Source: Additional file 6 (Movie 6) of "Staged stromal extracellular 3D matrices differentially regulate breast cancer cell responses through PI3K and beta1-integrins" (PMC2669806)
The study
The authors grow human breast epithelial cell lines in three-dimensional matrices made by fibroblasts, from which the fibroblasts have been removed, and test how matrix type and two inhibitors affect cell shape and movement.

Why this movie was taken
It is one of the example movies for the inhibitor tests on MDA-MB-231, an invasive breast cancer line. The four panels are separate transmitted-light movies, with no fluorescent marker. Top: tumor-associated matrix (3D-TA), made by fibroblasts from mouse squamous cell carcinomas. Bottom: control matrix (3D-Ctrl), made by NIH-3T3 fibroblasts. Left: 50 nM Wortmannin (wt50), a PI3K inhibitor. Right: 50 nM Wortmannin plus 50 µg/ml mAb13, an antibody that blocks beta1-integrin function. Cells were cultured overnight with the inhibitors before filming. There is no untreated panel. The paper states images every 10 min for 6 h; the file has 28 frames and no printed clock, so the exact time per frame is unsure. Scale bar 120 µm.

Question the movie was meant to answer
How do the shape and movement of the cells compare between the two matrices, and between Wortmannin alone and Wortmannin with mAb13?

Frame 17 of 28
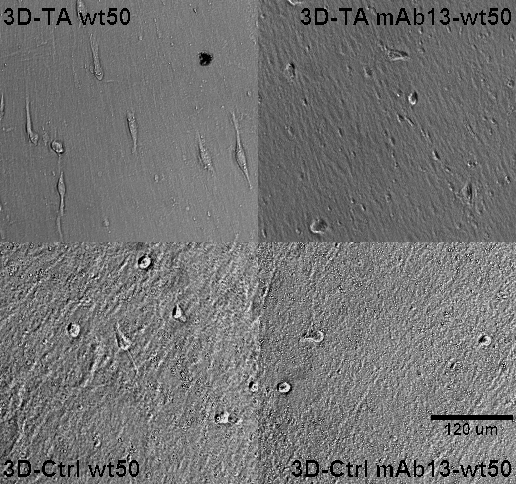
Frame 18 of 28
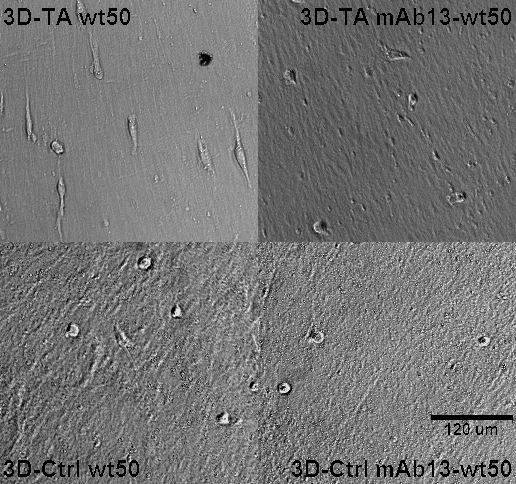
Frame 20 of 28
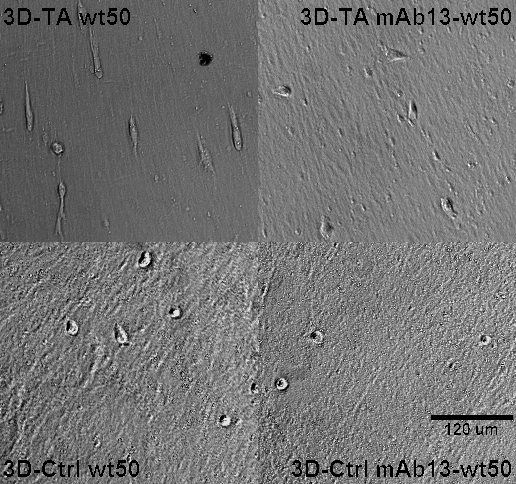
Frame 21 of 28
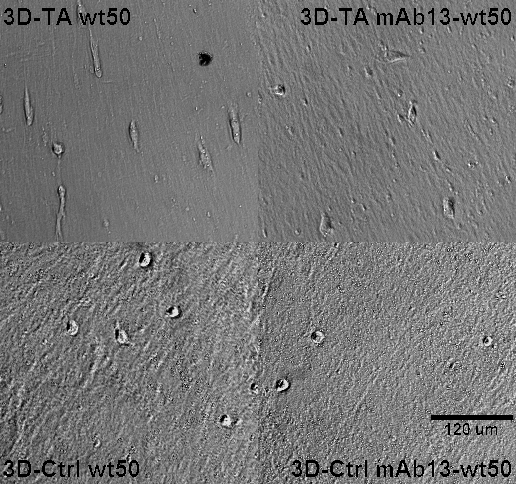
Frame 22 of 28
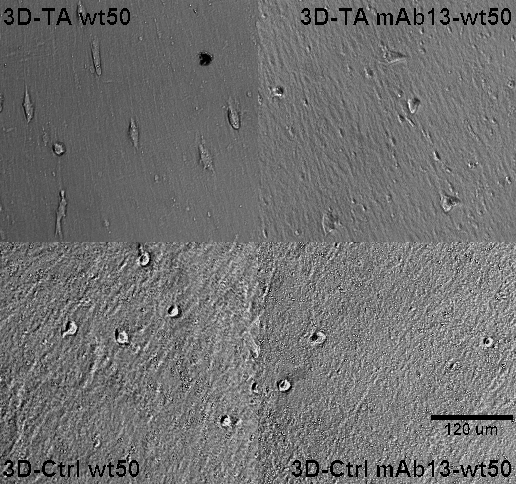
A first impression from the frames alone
A probable mitosis with an unusually long rounded phase under Wortmannin. Seen: this cell is compact by about frame 17, smooth and nearly circular from about frame 22-23, oval at 27, and pinched at mid-length at 28. If all the rounding is mitotic, it lasted about 10 frames (100 min or more). If only the smooth phase counts, it lasted 5-6 frames. Established: mitosis in many cultured human lines takes about an hour or less, and Wortmannin at nanomolar doses has been reported to inhibit Polo-like kinase 1 as well as PI3K. Inference: 50 nM could be slowing mitotic progression, so the inhibitor's effects here may not be purely PI3K. Early rounding could instead be ordinary loss of adhesion before mitosis, and one cell is only a hint.

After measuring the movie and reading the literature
One probable division, no clear slowing
One cancer cell treated with Wortmannin rounds up and begins to pinch in the last frame; its smoothly round phase lasts about as long as in the one untreated cell that can be timed, so this movie gives no good evidence that the drug slows division, though one cell against one cannot rule it out.

The test this claim needs, many marked divisions with and without 50 nM Wortmannin in the same matrix, cannot be run on these files. What follows rests on one treated and one untreated cell.

What is seen. One cell in the 3D-TA Wortmannin panel draws in its extensions, becomes a smooth sphere, turns oval and is notched at mid-length in the last frame. The variation of its halo radius is 0.14-0.23 in frames 17-22, about 0.10 in 23-26, then 0.14 and 0.28; its long axis grows from 18.7 to 22.6 pixels from frame 26 to 28, with two lobes around a dim middle. Drift and repeated frames do not explain this. Early cytokinesis is the best reading, though two daughters are never seen.

Was it slow? It depends on the start. From smooth sphere (23) to furrow (28) is five intervals, 50 to 67 min. The one untreated MDA-MB-231 division that can be timed, on plastic in Additional file 3, is a smooth sphere in frames 13-17 and two-lobed at 18: also five. Counted from full compaction the treated cell takes eleven intervals and the untreated five to six, because the untreated cell keeps a lamella until frame 11. That count favours the first reader.

I weigh it lightly because compactness is a poor mark of mitosis here. Untreated cells become compact for many frames with no division seen, and so do cells in the 3D-Ctrl Wortmannin panel. The paper reports that 50 nM Wortmannin lowers elongation (Figure 3) and cuts Akt activity by 53% in this matrix (Figure 2b). The caution also runs the other way: one untreated cell became a nearly smooth sphere in frames 31-34 and then protruded again, so smoothness alone does not prove mitosis either. Several shape measures separate frames 20-22 from 23-27 weakly, and the treated furrow is shallower than the control's, so a delay of an interval or so would be missed.

So the shape sequence is confirmed and a slowed mitosis is not supported. The PLK1 link is untested; even a real delay would not single it out, since a review reports that PI3K/AKT inhibition itself delays anaphase (PMC4588110). Round division of MDA-MB-231 in 3D matrix is known (PMC4872764). The source paper tracked only non-dividing cells, and the figures opened (2-7) do not show division.

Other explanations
(1) Wortmannin delays mitosis via PLK1: about 3%. For: 11 intervals if frames 17-22 are mitotic; direct inhibition of PLK1 by wortmannin is recalled, not retrieved. Against: 5 against 5 intervals on the matched smooth phase; nothing in the movie separates PLK1 from PI3K. (2) Delay via PI3K itself: about 6%. For: review PMC4588110 says selective PI3K/AKT inhibition reduces PLK1-Ser99 phosphorylation and delays metaphase to anaphase; Figure 2b shows 53% Akt inhibition by Wt50 in 3D-TA, so the drug is active on its intended pathway. Against: same matched interval. (3) Natural long mitosis in one cell, no drug effect: about 8%; cannot be excluded with n = 1. (4) Not mitosis, one cell changing shape: about 10%. For: smooth rounding without division occurs. Against: sphere, oval, mid-length constriction with two lobes and no protrusion. (5) Apoptosis: about 2%. Against: no blebs or fragments, area 256, 254, 280 px in 26-28. (6) Frame interval unsure: changes 50 to about 67 min, not the conclusion.

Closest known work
Nearest, PMC4872764 (opened, passages): MDA-MB-231 divisions in 3D collagen; more than 25% elongated in 3D and under 5% on 2D, so round division is also a normal mode; mitosis in the elongated 3D mode was shorter than on 2D (10 and 13 cells; the passage's example is HT1080). Differs: collagen, no Wortmannin. PMC4588110 (opened, passages): review reporting delayed metaphase to anaphase on PI3K/AKT inhibition, with lower PLK1-Ser99 phosphorylation. Differs: on-target route; no delay established here. PMC12832742 (opened, passages): PI3K/AKT inhibitors shorten the arrest before death of KSP-inhibited HeLa cells; other drugs and line. Direct wortmannin-PLK1 inhibition: memory only, not found in checks. What is left as new: nothing established.

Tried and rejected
First automatic outline merged the cell with debris and was discarded. The masked outline includes the dark halo and understates the furrow, so halo radius and an axial profile were added. Dropped after checking: the claim that the second 2D cell in S3 simply stays round from 28 to 37; it protrudes at 30 and 36 and is a near-smooth sphere only in 31-34. Long-compact cells in 3D-Ctrl wt50 were considered as arrested mitoses; without a DNA marker this cannot be decided, and low elongation is the paper's reported phenotype there. MCF-7 and MCF-10A movies are other lines and were not timed; S4 and S5 gave no clear timed division at the sampled frames; paired bright cells in S3 3D-Ctrl have no resolvable history. Searches for MDA-MB-231 mitotic duration and wortmannin with PLK1 gave no direct measurement.

